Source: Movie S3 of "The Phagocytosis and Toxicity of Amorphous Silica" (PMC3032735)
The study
The authors expose cultured mouse macrophage lines and several non-macrophage cell lines to silica particles, and test how the cells interact with the particles and whether the cells survive.

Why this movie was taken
It films a non-macrophage line, COS-7 (monkey kidney fibroblast), for comparison with a similar movie of MH-S mouse alveolar macrophages. Filming runs before and after addition of 3 µm spherical amorphous silica particles (25 µg/cm²); the exact time of addition is not stated. The view is a single grey DIC panel, 63x oil objective, on a widefield microscope. The medium is CO2-independent, with 0.2 µg/ml propidium iodide, a dye that stains nuclei of cells whose membrane has become permeable; the two frames seen show no separate dye channel. Images were taken every minute for 16.5 h; the printed clock runs from 00:00 to 16:30 (h:min). No scale bar; the particles are nominally 3 µm across.

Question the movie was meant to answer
How do COS-7 cells and the silica particles interact over many hours, and what happens to the cells' shape and survival?

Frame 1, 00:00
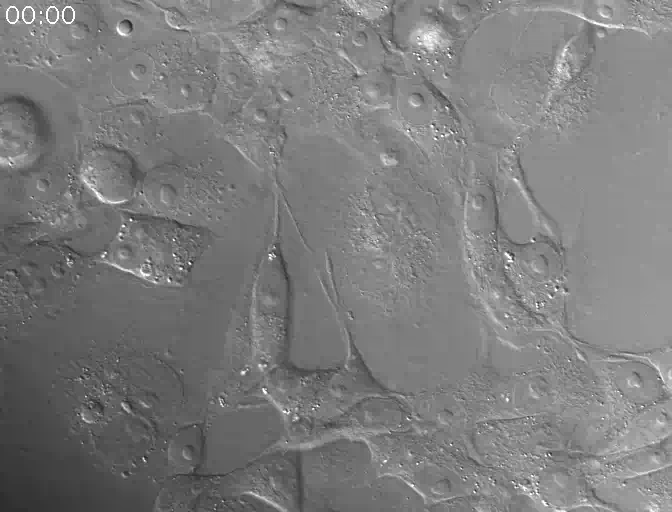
These COS-7 cells are in their baseline state: an adherent, mostly well-spread fibroblast layer, with no obvious field of silica spheres on it yet. Actin-driven lamellae and adhesions to the substrate hold such cells flat. Here the cells overlap or abut along raised edges, and some are drawn into narrow, tapered processes. The largest spread cell, near the centre, keeps its organelles in a granular zone around the nucleus, probably mitochondria, lysosomes and other vesicles, while its periphery is thin and nearly featureless. Many nuclei have smooth outlines and one prominent nucleolus, as expected of intact, biosynthetically active cells.

The layer is not uniform. Two cells at the left are rounded and thick, which could mean mitosis or loss of adhesion; one frame cannot separate these. Below them, a compact, angular cell holds many refractile vesicles and may be stressed or retracting. One isolated small sphere near the top could be a particle, bleb or droplet.

Macrophages carry receptors and actin machinery specialised for engulfing particles; fibroblasts generally take up micrometre-sized particles far less efficiently. The experiment therefore asks whether silica contact alone harms cells, or whether internalisation matters. Propidium iodide would report membrane failure, but this DIC view shows only morphology.

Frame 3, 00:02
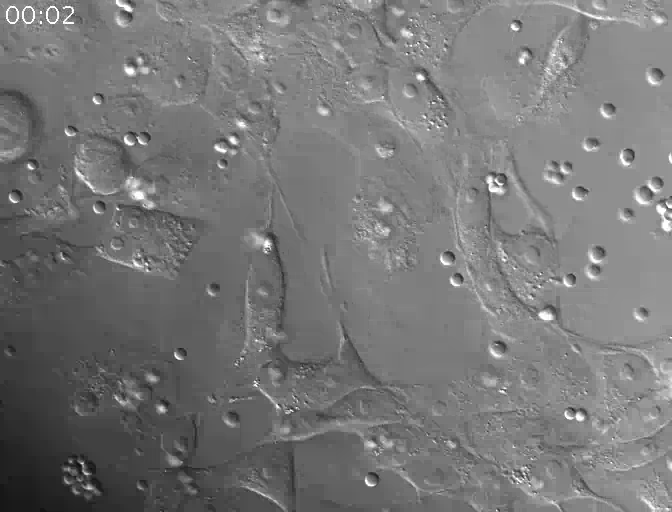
Silica has now reached the cells: within two clock minutes, dozens of smooth, near-uniform spheres lie over the layer and the open areas between cells, singly, in pairs and in clumps. The cells did not gather them. Dense 3 µm silica sinks at several µm per second, so sedimentation alone explains such sudden, scattered arrival, and more may still be falling. The isolated sphere noted at 00:00 matches these, so it was probably an early particle.

The COS-7 cells show no clear response yet. Lamellae, tapered processes and raised borders persist, and the two rounded cells and the angular, vesicle-rich cell were abnormal before exposure. The different vesicle pattern in the angular cell could be organelle movement or a focus shift. Some spheres are blurred and bright over thick perinuclear regions, probably resting above the focal plane on the dorsal membrane. Position over a cell shows neither binding nor uptake; that would need spheres to travel with the cell.

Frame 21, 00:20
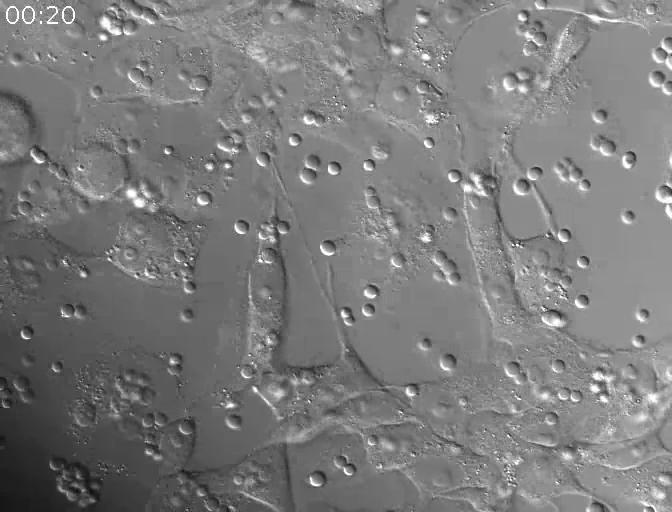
The layer has taken on more silica by sedimentation: sphere numbers rise mostly by 00:04 and change little after about 00:12, so delivery is largely over. What follows depends on the surface beneath. Some spheres on open ground at the right stay almost fixed, while several over cells shift within minutes. Beside the nucleus of the right-hand cell, a small group assembles from about 00:14 over the vesicle-rich cytoplasm, and by 00:20 one of a pair just outside its edge seems to have moved onto it.

This selective movement suggests adhesion to the dorsal membrane and coupling to rearward actin flow, which in 3T3 fibroblasts carries surface-bound beads toward the nucleus (PMC5299216). Rolling off thick regions is an alternative. Many spheres over cells now look sharp, but focus was off until about 00:10 and recovered by 00:12, so this does not show uptake.

Most cells stay spread, with modest edge remodelling. The angular cell's margin has become rounder, but it already looked abnormal before most of the silica arrived.

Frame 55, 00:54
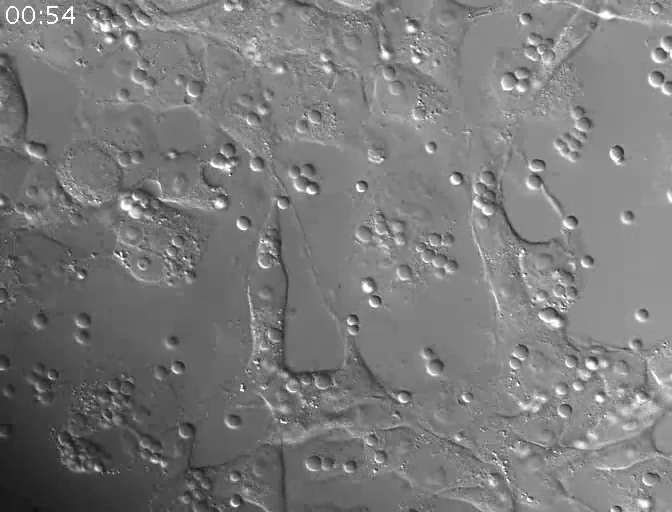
The spread COS-7 cells are now collecting silica, pulling scattered spheres inward into perinuclear groups. On the large central cell, one sphere left the thin periphery, covered most of its path by about 00:36, then slowed beside the granular organelle zone, where other spheres have gathered. Nearby, a pair and single spheres converged into a tight foursome. At the lower left, a large clump moved steadily, as a unit, about two sphere diameters toward its cell's granular centre. Converging paths that slow near organelles fit adhesion plus rearward actin flow better than rolling or drift. Spheres nearer the nucleus also show lower contrast, which could mean sinking into the membrane, early engulfment or a different focal height.

I should correct an earlier reading: some "open ground" at the right is probably thin lamella, since clusters there merged into a column while others stayed fixed.

The cells remain spread, with remodelled edges, and one rounded cell has flattened. I see no widespread retraction or blebbing, so collecting silica has not visibly harmed them yet.

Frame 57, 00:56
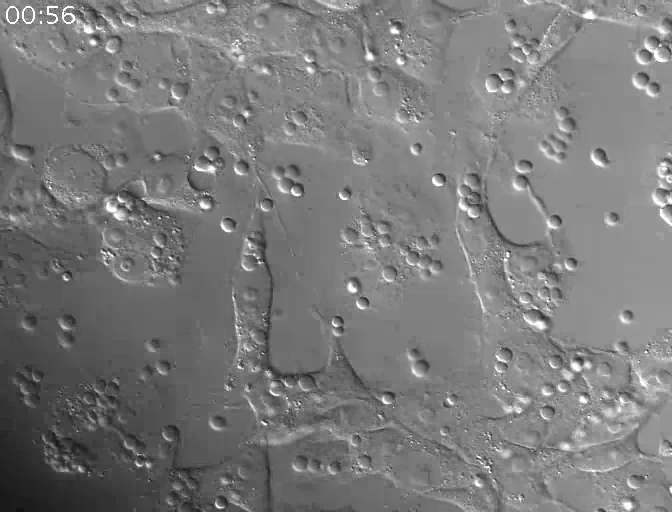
The whole field, cells and open-ground spheres alike, slid together by roughly one sphere diameter. This is a stage or frame shift, not migration, and I discount it when judging movement. Once it is removed, the COS-7 cells have changed very little in two minutes. The perinuclear sphere groups on the central cell, the cluster on the narrow cell to its right and the spheres beside that cell's neighbour keep their arrangement, so the gathered silica is staying with the cells.

One single sphere above the central cell's granular zone seems to have moved about half a sphere diameter toward it. That would be roughly 0.5–1 µm/min, a plausible pace for continuing actin-coupled inward transport, though one small step is weak evidence.

The concave edges and the thin strand linking spheres at the right persist. The fine border beside the central tapered cell looks partly lost, but compression could hide it, so I would not call this retraction. Uptake remains unproven, and no new rounding or blebbing is evident.

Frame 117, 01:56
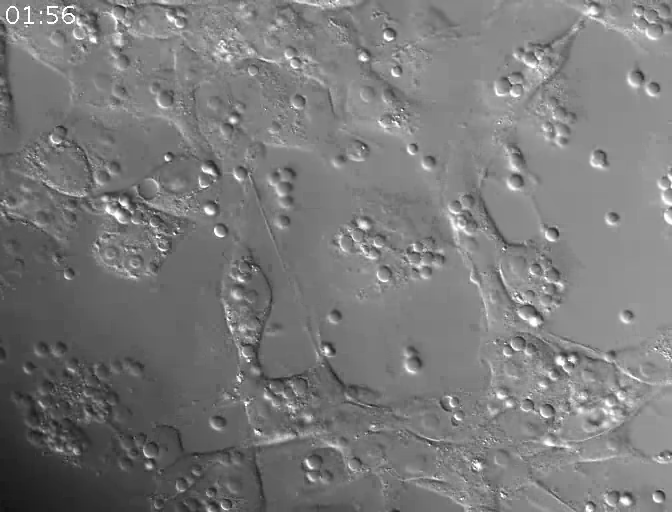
The COS-7 cells keep concentrating silica around their nuclei, though some of it still rides on top. On the central cell, one bright, out-of-focus sphere arrives from the periphery, reaches the edge of the left perinuclear group by about 01:30, passes over it by 01:44 and emerges on its far side by 01:56. It sits higher than the group, so it is probably outside, bound to the dorsal membrane or to an overlapping neighbour. The sphere that started beside it moved about two diameters sideways instead. The right group packs closer. At the lower left, spheres now ring the granular cell centre, and the cell at the far upper right has also gathered its load. Several isolated spheres on the right stayed put, arguing against drift and favouring adhesion with rearward actin flow.

The narrow cell drew its upper process down into a shorter, rounder body, bringing several spheres close to its nucleus, probably by contractile tail retraction. The straight strand beside it, already present at 00:54, persists; it is perhaps a tensioned cell edge.

The spheres' retention during this reshaping supports firm attachment or uptake, but DIC cannot tell which. Most cells remain spread, without evident widespread blebbing; one local retraction does not show toxicity.

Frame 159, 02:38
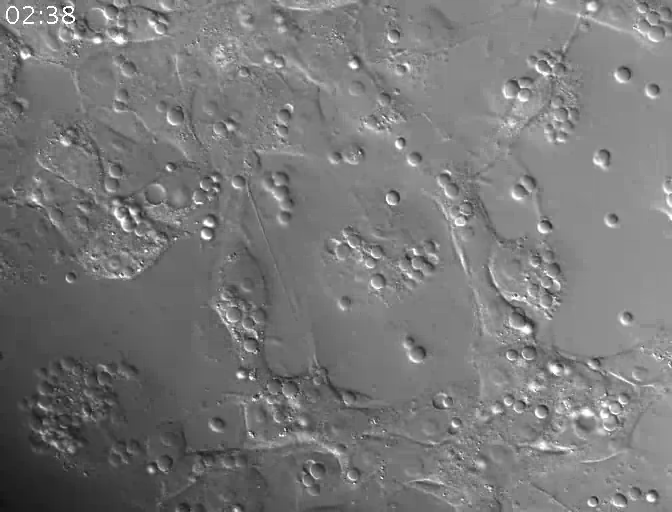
The COS-7 cells are now packing their collected silica into tighter juxtanuclear clusters. At the lower left, outlying spheres draw into a compact rosette around the granular centre. In the narrow cell, spheres shift from along the body into one cluster below the nucleus, leaving the upper end clear. The cell to the right of the central one also keeps its load to one side of its nucleus. Such one-sided gathering could reflect dynein-driven transport of internalised particles toward the centrosome, or spheres sliding off the nuclear dome while still outside.

On the central cell, an isolated sphere below the groups creeps about one diameter inward. The sphere that had ridden over the left group moves on outward by about two diameters, bright and blurred at first, then sharp. It is the same one that came in from the opposite side, so the group never captured it; it probably travelled high on the dorsal surface and came down. Not every sphere near the nucleus is engulfed or firmly held.

The angular, vesicle-rich cell at the left has spread into a broad fan by about 02:18, weakening my earlier suggestion that it was stressed or retracting. I see no widespread blebbing or rounding.

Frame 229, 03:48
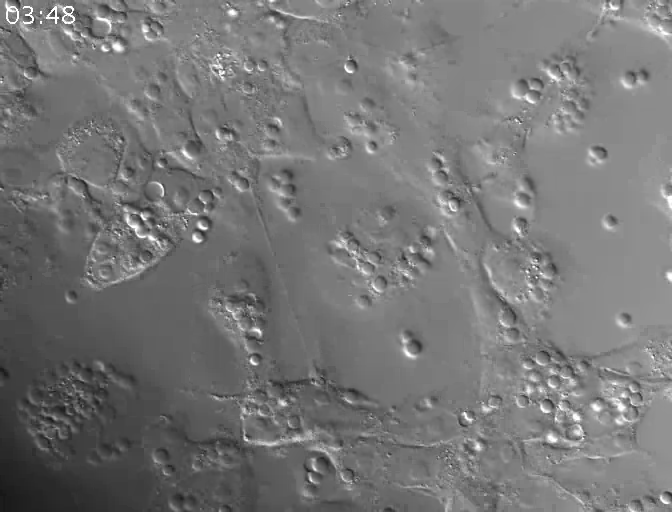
The COS-7 cells keep drawing in silica while migrating and changing shape. On the central cell, two outlying spheres each creep a little over one diameter inward over the hour. The one above, which earlier crossed the left group, loses contrast from about 03:00 while a stationary pair nearby stays distinct, which could reflect engulfment or a change in height near the nuclear dome. At the lower right, scattered spheres pack into denser perinuclear clusters.

The angular, vesicle-rich cell narrows into a tapered spindle, already clear by 03:00–03:10, advancing one pointed end by about a sphere diameter while several spheres stay with its opposite part. This polarised shape suggests active protrusion and contraction, further weakening my stress reading. At the upper right, one granular cell body moves about three sphere diameters downward while a neighbouring triplet stays behind, so that silica was not firmly coupled to it.

Two isolated spheres at the far upper right come together by about 03:36, so that apparent open ground probably includes a thin lamella too. Widespread blebbing or detachment is still not evident.

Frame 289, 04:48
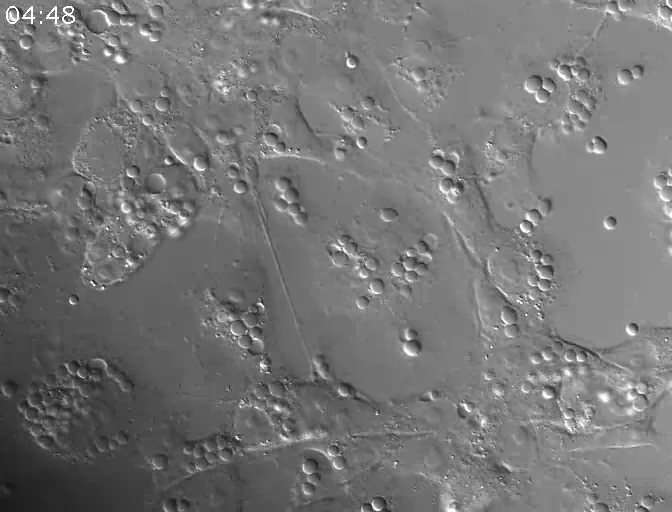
The COS-7 cells are now mostly consolidating their silica. In the cell to the right of the central one, a loose string of spheres closes up toward the nucleus by about 04:18, while the load beside it settles into a tight column. The lower-left cell's load forms a crescent beside the smooth nuclear area. This one-sided packing fits gathering around a centrosomal region, but spheres piling against the nuclear bulge from outside would look similar.

The central cell's two groups barely move. The sphere above them regains a sharp outline without moving, so its earlier fading was probably height or focus, not engulfment.

Near the lower-right margin, a free-looking sphere moves about one diameter in small steps between about 04:08 and 04:30, then stops beside that cell's edge, perhaps tugged by a protrusion. The edge nearby becomes a smooth, taut arc, suggesting actomyosin tension. The angular cell loses its straight spindle border and draws spheres inward; its crowded, refractile interior could mean thickening or vesicle accumulation. Most cells remain spread.

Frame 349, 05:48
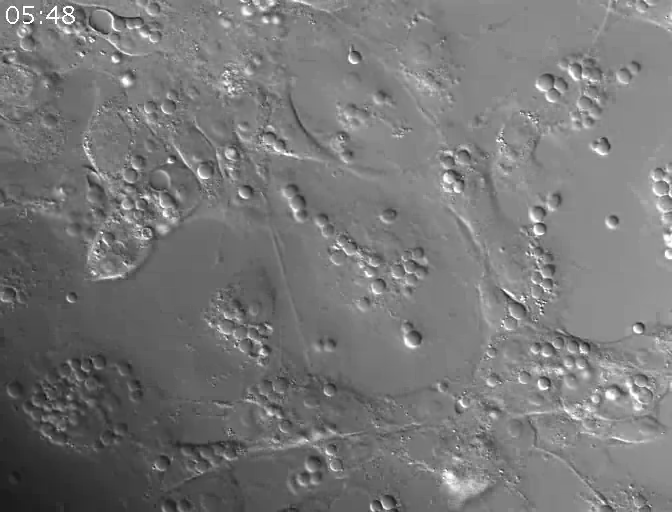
The COS-7 cells are still moving silica inward, and the step is now local. On the central cell, the chain at its upper left strings out. Two spheres leave its inner end and cover roughly two diameters toward the perinuclear groups, while the rest stay behind. At this cell's lower-left margin, another pair moves about one and a half diameters inward. Such separation argues against passive drift and fits individually attached spheres coupled to rearward flow, though internalised spheres on microtubules remain possible.

In the cell right of the central one, small refractile vesicles or lipid droplets crowd beside the sphere column, so silica and organelles share the juxtanuclear zone. Beside it, the narrow cell's edge shortens into a teardrop ending on a sphere, perhaps a retracting process draped over it.

The long strand and the lower-right cell's taut arc look softer at 05:48, but focus is also less sharp, so this does not show tension release. The angular cell's margin turns concave, probably from contraction between adhesions. Widespread blebbing and detachment are still absent.

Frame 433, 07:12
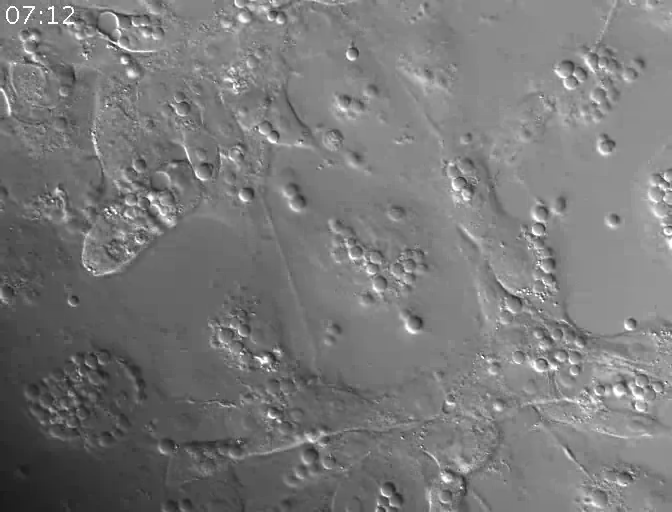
The COS-7 cells are finishing local collection while carrying gathered silica along as they move. On the central cell, the stretched chain parts between about 06:16 and 06:30: its inner spheres join the perinuclear group, while an outer pair barely moves. Adjacent spheres evidently differ in their coupling to inward transport. The pair at the lower-left margin pivots as it creeps inward.

At the upper right, the sphere-laden group and its triplet shift about one to one and a half diameters outward, mostly after 06:16, while isolated spheres nearby stay put. The triplet's earlier lag therefore did not mean lasting lack of attachment. The granular body beside it fades as it shifts the same way, perhaps flattening or leaving focus.

The angular cell turns its pointed end into a smooth, rounded lobe with spheres packed behind it, probably through cortical contraction. The bright mass at the lower margin resolves into steep cell borders enclosing spheres, possibly local thickening. Widespread blebbing or detachment remains absent, and uptake is unresolved.

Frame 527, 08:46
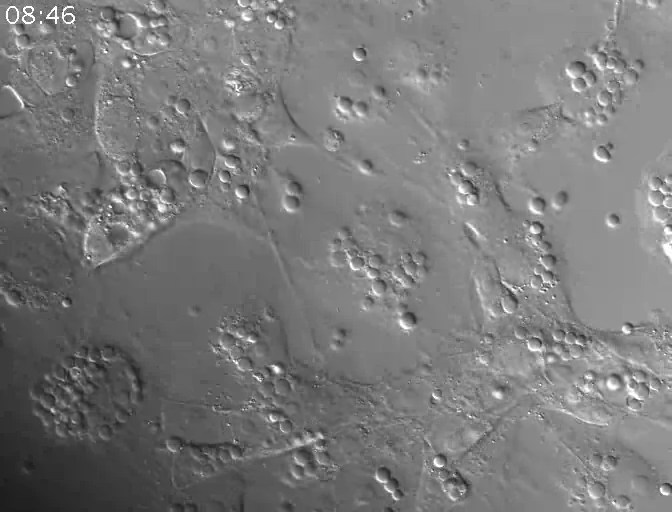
The COS-7 cells have largely finished collecting and are now reshaping around their silica. The central cell's groups barely move, while the lower-right cell packs its looser spheres into a tighter band. At the lower margin, the steep borders enclosing spheres relax by about 08:00, leaving a compact cluster on a flatter cell, and the long bright ridge beside it shortens to its left part. This supports reversible local contraction, followed by spreading.

The angular cell's rounded lobe is pointed again by 07:28, so that rounding was brief. Inside it, a smooth body wider than the spheres becomes distinct by about 08:00 and remains. It is probably a fluid-filled vacuole, perhaps from macropinocytosis or swollen endosomes, though a structure coming into focus is possible. The spheres crowd behind it.

The lower-left rosette now clearly borders a smooth oval, probably the nucleus, as spheres gathering around it would. The cells remain attached without widespread blebbing; uptake is still unproven.

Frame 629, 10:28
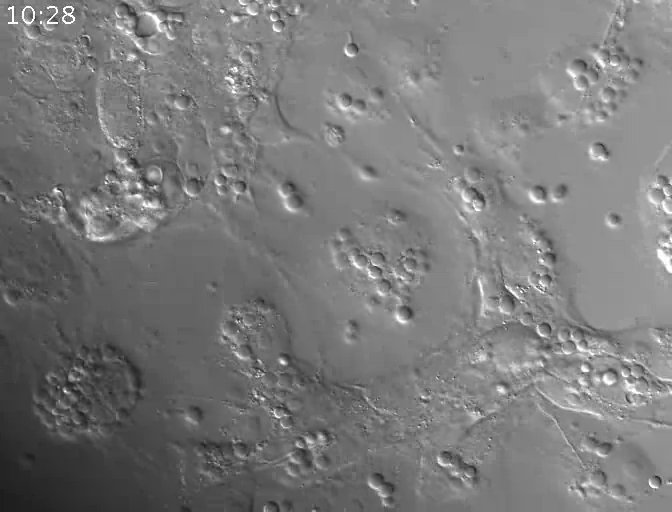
The COS-7 cells are holding silica against their nuclei while one cell contracts more strongly. The angular cell keeps its pointed end until about 09:36, then draws it back into a blunt, rounded margin by 10:28. Its interior thickens into a refractile crowd in which the probable vacuole is no longer distinct. This looks like adhesion release and actomyosin contraction, but it could be early injury: the cell recovered from its earlier rounding, so this frame alone cannot tell. The vacuole may have shrunk or fused, or simply be hidden by the thickened cytoplasm.

In the cell right of the central one, the sphere column bends into an arc around a smooth oval, probably the nucleus. The cell between the central and lower-left cells shows a similar arrangement. The central cell's groups stay put, while the pair below them creeps about one diameter inward, so transport is slow but not over.

At the lower right, a straight strand present since about 05:48 stays in place and looks sharper at 10:28, so it is probably a long-lived tensioned cell edge. Most other cells remain spread, and uptake is unresolved.

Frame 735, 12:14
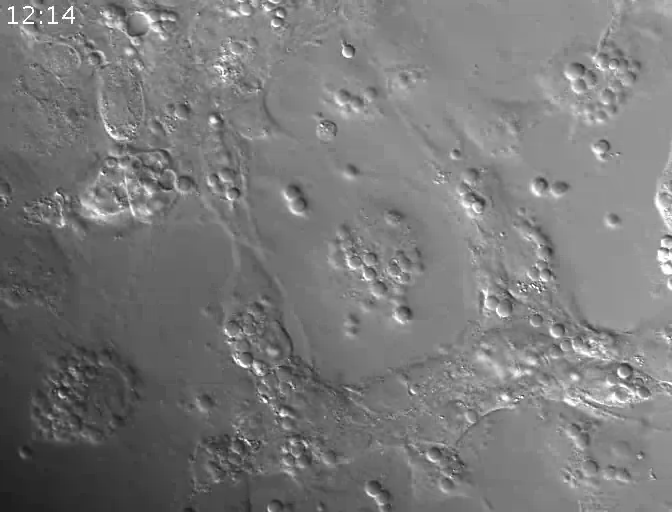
The refractile mass at the angular cell is resolving into two compact lobes instead of breaking down. A short curved border at its lower edge is faint at 10:46, lengthens by 11:20, and runs straight between the lobes from about 11:40. It is probably a cell–cell contact straightened by cortical tension, which would mean I had merged two abutting cells. The right lobe supports this: it carries a large smooth round body, wider than a silica sphere, that has sat just beside the angular cell since 01:56 and so belonged to a neighbour. Recent division is less likely because no clear mitotic figure or cleavage furrow precedes it. Both lobes draw their lower margin in, and spheres crowd the right one. The angular cell's own vacuole stays indistinct.

From that mass, raised ridges extend along the central cell's margin, probably overlapping lamella edges or tension folds. At the lower right, the straight strand is no longer visible by 11:40, while the opposite edge of the same clear area becomes a smooth concave arc, suggesting tension redistributed between adhesions.

The central cell's silica groups barely move, while the lower-left load now lies mostly to one side of the nucleus. Cells remain attached without widespread blebbing; uptake is unresolved.

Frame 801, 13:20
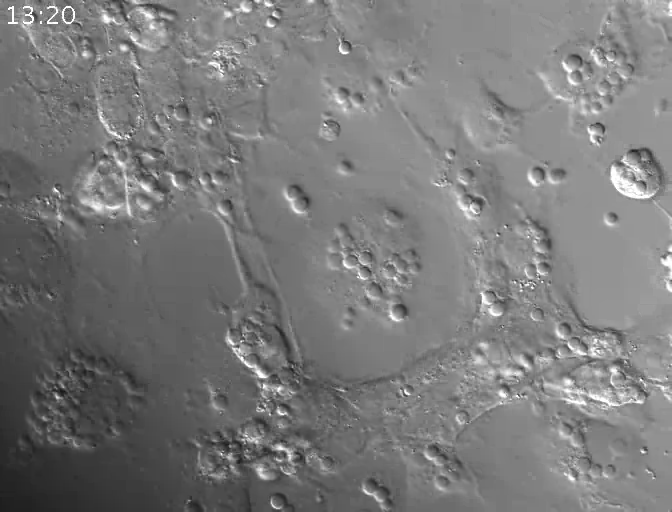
A COS-7 cell has strongly rounded while holding its silica, the clearest loss of spreading so far. It first shows only as a bulging edge at the right margin, then between 13:08 and 13:20 it shifts about two sphere diameters into view. Several spheres stay within its outline, so they are firmly attached or internalised, and a thin strand, probably a retraction fibre, trails from it. Release of adhesions with cortical contraction would explain this. Mitotic rounding or early injury is also possible; DIC shows neither chromosomes nor membrane permeability.

Contraction appears elsewhere too. At the lower margin, two silica-laden groups draw together into one refractile mass by about 12:48, probably as cells shorten or overlap. The lower-right cell thickens into a compact lens from about 12:36, so its earlier flattening was temporary. The central cell's margin sharpens into a smooth arc, suggesting tension, though its silica groups hardly move.

The straight border between the angular cell's lobes persists, favouring a cell–cell contact. Most cells remain spread.

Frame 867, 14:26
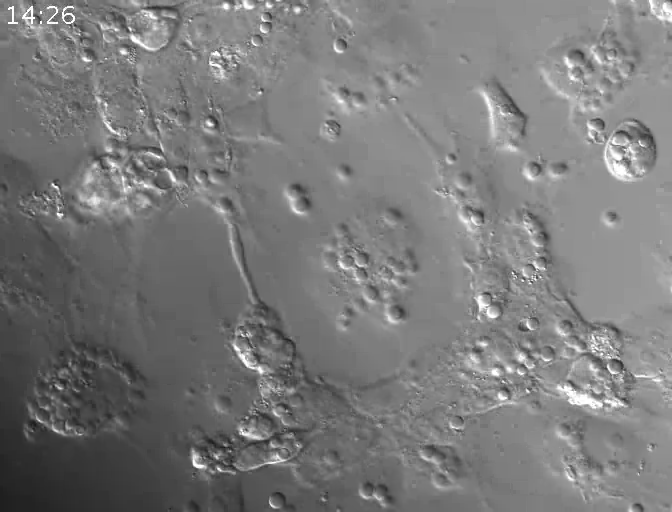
Several COS-7 cells are now contracting into compact bodies. The lower-right cell shortens from a lens to a rounded mass, mostly by 13:52, trailing a strand that is probably a retraction fibre. At the lower margin, the refractile mass separates into a granular clump and a smooth, elongated lobe holding spheres; a smooth, rounded body already bulges from the clump's outer end by 13:54, possibly a bleb. The small granular body at the upper right sharpens into a steep, angular cell, probably by contracting, though focus may contribute.

The rounded cell at the right loses its trailing strand by about 13:42, then shifts and becomes a larger, smoother oval. Its spheres rearrange yet stay within its outline, the strongest hint of uptake so far. No division follows in over an hour, so mitosis is less convincing; the smooth enlargement could be swelling from injury, but membrane failure is not shown.

Between the angular and lower-left cells, an edge bounds a smooth oval area beside the taut fold, probably a gap opening in the layer as its neighbours contract. The angular cells' straight border is fainter but still present. The central cell's silica groups stay put; its edges soften as focus rises off the substrate, so I would not read tension loss from them.

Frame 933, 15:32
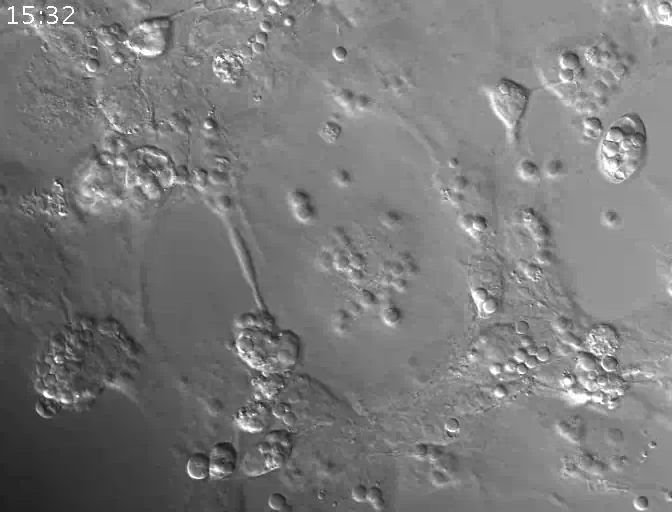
A small COS-7 cell at the lower margin now shows the clearest signs of injury in the movie. Its granular clump compacts by 14:48, and by about 15:00 it resolves into two smooth, rounded bodies, each wider than a silica sphere. They are probably blebs or a cell breaking into swollen fragments; membrane failure would need the propidium iodide signal. The neighbouring lobe shortens around its spheres.

The rounded cell at the right behaves differently: from about 15:00 it narrows and draws out a pointed end, with its spheres still inside its outline. This polarised shape suggests a working cytoskeleton and weakens my reading of injury swelling. The angular cell near it turns pear-shaped, with a tail and, by about 15:10, a thin strand toward its sphere-laden neighbour, fitting contraction between remaining adhesions.

The lower-left cell carries its whole rosette about two sphere diameters toward the angular cell, roughly 0.1 µm/min, and thickens, with a small rounded body standing out at its trailing edge, perhaps a bleb. The silica moves with the cell, so it is firmly held. The straight border between the angular cell's lobes is distinct again, favouring a lasting contact. The central cell stays spread with its silica groups steady, so similar-looking silica loads do not bring one shared fate.

